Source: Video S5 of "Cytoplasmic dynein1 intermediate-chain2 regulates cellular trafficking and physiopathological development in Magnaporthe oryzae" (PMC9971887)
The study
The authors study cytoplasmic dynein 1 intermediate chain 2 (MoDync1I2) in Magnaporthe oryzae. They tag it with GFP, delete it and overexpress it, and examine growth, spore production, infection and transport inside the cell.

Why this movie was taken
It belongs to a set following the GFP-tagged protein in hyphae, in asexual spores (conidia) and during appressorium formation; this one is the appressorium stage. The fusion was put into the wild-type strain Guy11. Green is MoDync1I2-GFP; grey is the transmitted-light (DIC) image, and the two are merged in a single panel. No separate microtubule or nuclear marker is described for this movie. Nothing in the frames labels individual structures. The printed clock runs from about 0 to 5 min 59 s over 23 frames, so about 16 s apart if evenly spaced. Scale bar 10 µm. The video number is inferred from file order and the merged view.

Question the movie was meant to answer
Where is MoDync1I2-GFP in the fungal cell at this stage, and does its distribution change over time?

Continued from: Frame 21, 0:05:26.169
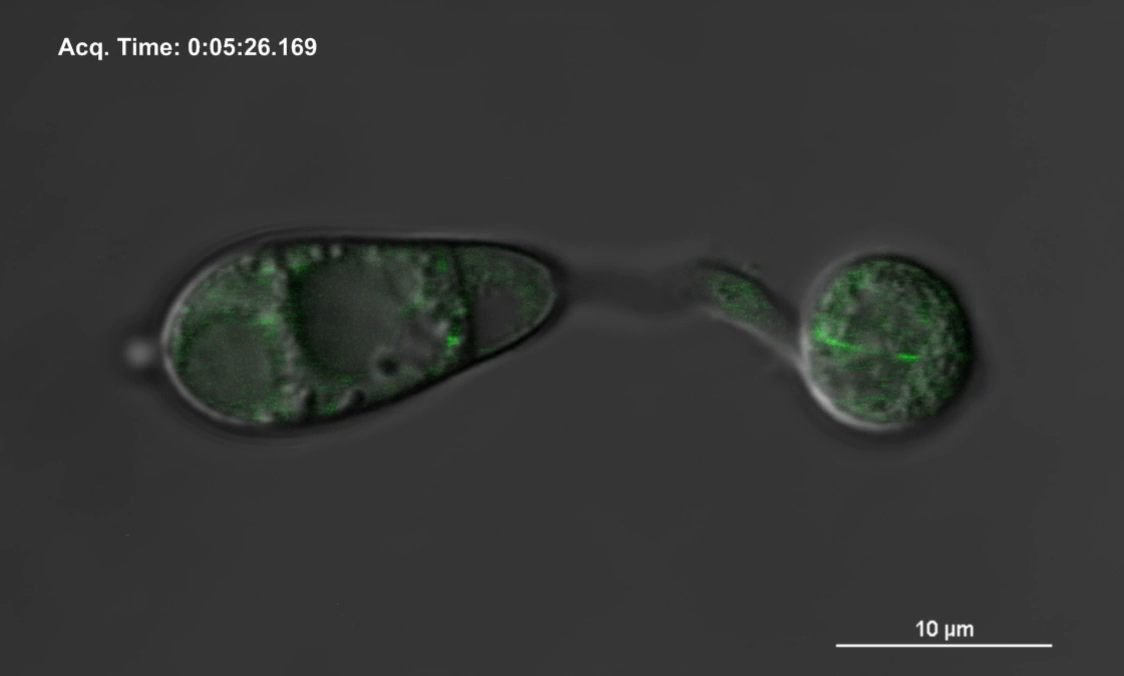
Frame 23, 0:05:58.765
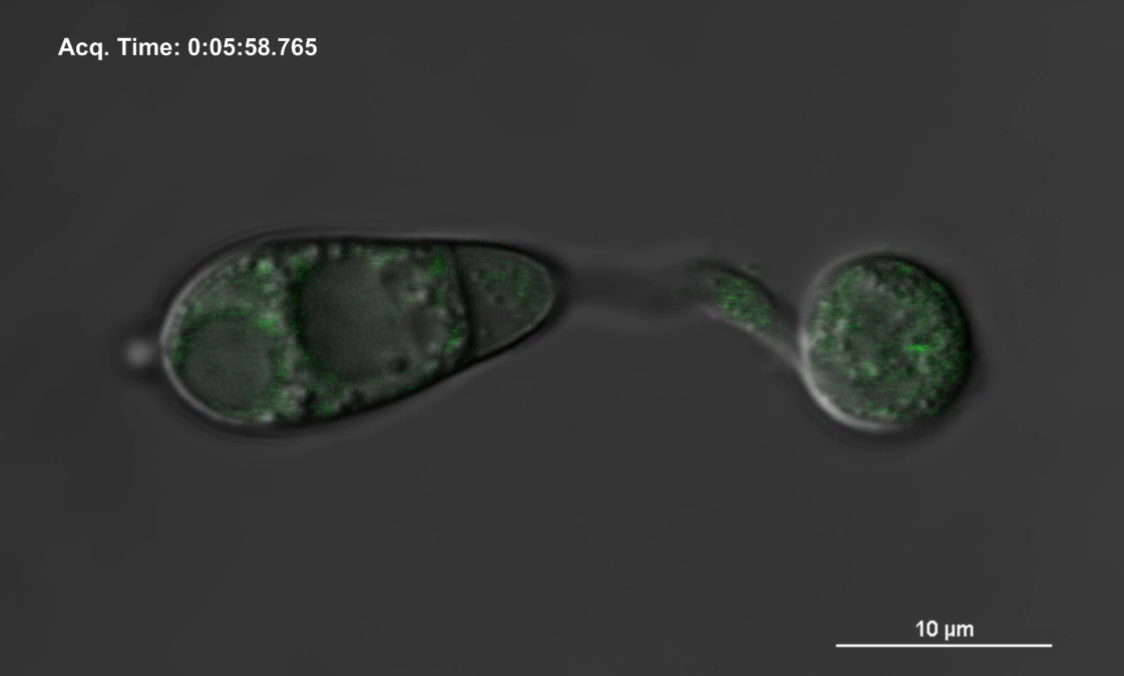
The neck-side pool of MoDync1I2 disperses while the inner linear pool persists. The neck streak drops to a weak patch within 16 s and to haze by the end, as the inner streak lengthens toward it from about 1 µm to nearly 2 µm and signal extends into the gap that had separated them. The inner streak is then short again, centred about 1 µm farther from the neck. It can be followed back through every frame since about 4:05, nearly two minutes, drifting roughly 1.5 µm sideways through the cell. Dynein redistributing along one lasting track would fit this best, though a tubular organelle tilting through the focal plane could look the same.

In the middle spore cell, the focus beside the septum nearest the germ tube fades away as small vacuole-like compartments come into view there, so organelle movement may have displaced or hidden it. In the tip cell, the large smooth space becomes indistinct and MoDync1I2 haze now appears where it lay, so the compartment has shrunk, moved or left the plane. The basal cell keeps its diffuse pool, and the germ tube its granular signal.

Over six minutes, MoDync1I2 occupies the cytoplasm of spore, germ tube and appressorium, with clusters turning over locally. The haze has faded by about a third in the appressorium and two fifths in the spore. Photobleaching probably explains that general loss, but not foci that repeatedly reappear, and the appressorium never gains signal overall.

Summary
A three-celled rice blast conidium has formed a round appressorium through a germ tube. At this stage the spore normally exports reserves and later dies, though neither event is seen here. Dynein moves cargo toward microtubule minus ends, and MoDync1I2 helps link the motor to dynactin and cargo. Throughout the movie, MoDync1I2 forms a weak cytoplasmic haze, fainter in the vacuole-like spaces, with brighter clusters that turn over. From 0:00 to 0:49, foci appear and vanish at the spore cortex, near septa and at the appressorium edge, often within 16 s, though one peripheral appressorial focus lasts nearly 50 s before spreading into a diffuse patch. From about 1:38 to 2:10, another appressorial cluster lasts over 30 s. Between about 3:00 and 3:48, a pool builds and fades beside the neck, and another forms there by 4:37. A further appressorial focus, seen from about 4:05, becomes a streak up to 2 µm long and stays visible to the end while drifting about 1.5 µm sideways; near 5:26 it lines up with a second streak from the neck. The appressorium keeps its size and outline while its granules rearrange within every interval, unlike the quiet basal spore cell. A dim pool beside the basal septum persists throughout.

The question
The movie answers partly. MoDync1I2-GFP is cytoplasmic in the conidium, the visible germ tube and the appressorium, with cortical, near-septal and internal clusters (0:00, 0:49, 2:10). Its distribution changes locally within tens of seconds: compact foci come and go, and streaks appear late in the appressorium (4:37, 5:26). The haze fades by about a third in the appressorium and two fifths in the spore, probably mainly by photobleaching. The appressorium never gains signal overall, so no clear net transfer from the spore is visible, but uneven fading could hide a small one. The structures carrying the signal, and any transport direction, remain unknown, because there is no second marker, one focal plane is shown, and frames are 16 s apart. The septum nearest the germ tube sharpens late, so slight focus drift may contribute. Six minutes in one cell cannot cover appressorium development.

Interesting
1. An appressorial cluster becomes a streak after about 4:20 and survives in stirring cytoplasm. Dynein may lie along a microtubule or a tubular organelle that is being swept sideways. The companion conidium movie also shows lines, running from steady clusters at the septa, which makes tracks plausible. The streak is clear, but its identity is a guess. Fast z-stacks with tagged tubulin, with and without a microtubule-depolymerising drug, would test this.

2. Clusters recur beside the appressorium neck, and near the septa. These regions may recruit dynein repeatedly, or passing cargo may pause there. I am moderately sure of the recurrence, but not of its cause. Photobleaching the neck pool or the germ tube separately, with rapid imaging, would distinguish local recruitment from delivery; a tagged dynactin subunit could show whether the clusters contain motor complexes.

3. The spore's vacuole-like compartments change. A space about 2 µm across that excludes MoDync1I2 opens in the middle cell from about 0:33, beside the septum nearest the germ tube, and other small ones follow later; the large smooth space in the tip cell becomes indistinct after about 5:10, with haze appearing in its place. This could reflect vacuole remodelling or autophagy, but focus drift is a strong alternative, so confidence is low. A vacuolar dye and GFP-Atg8, imaged in z-stacks in wild type and the deletion mutant, would test dynein's role.

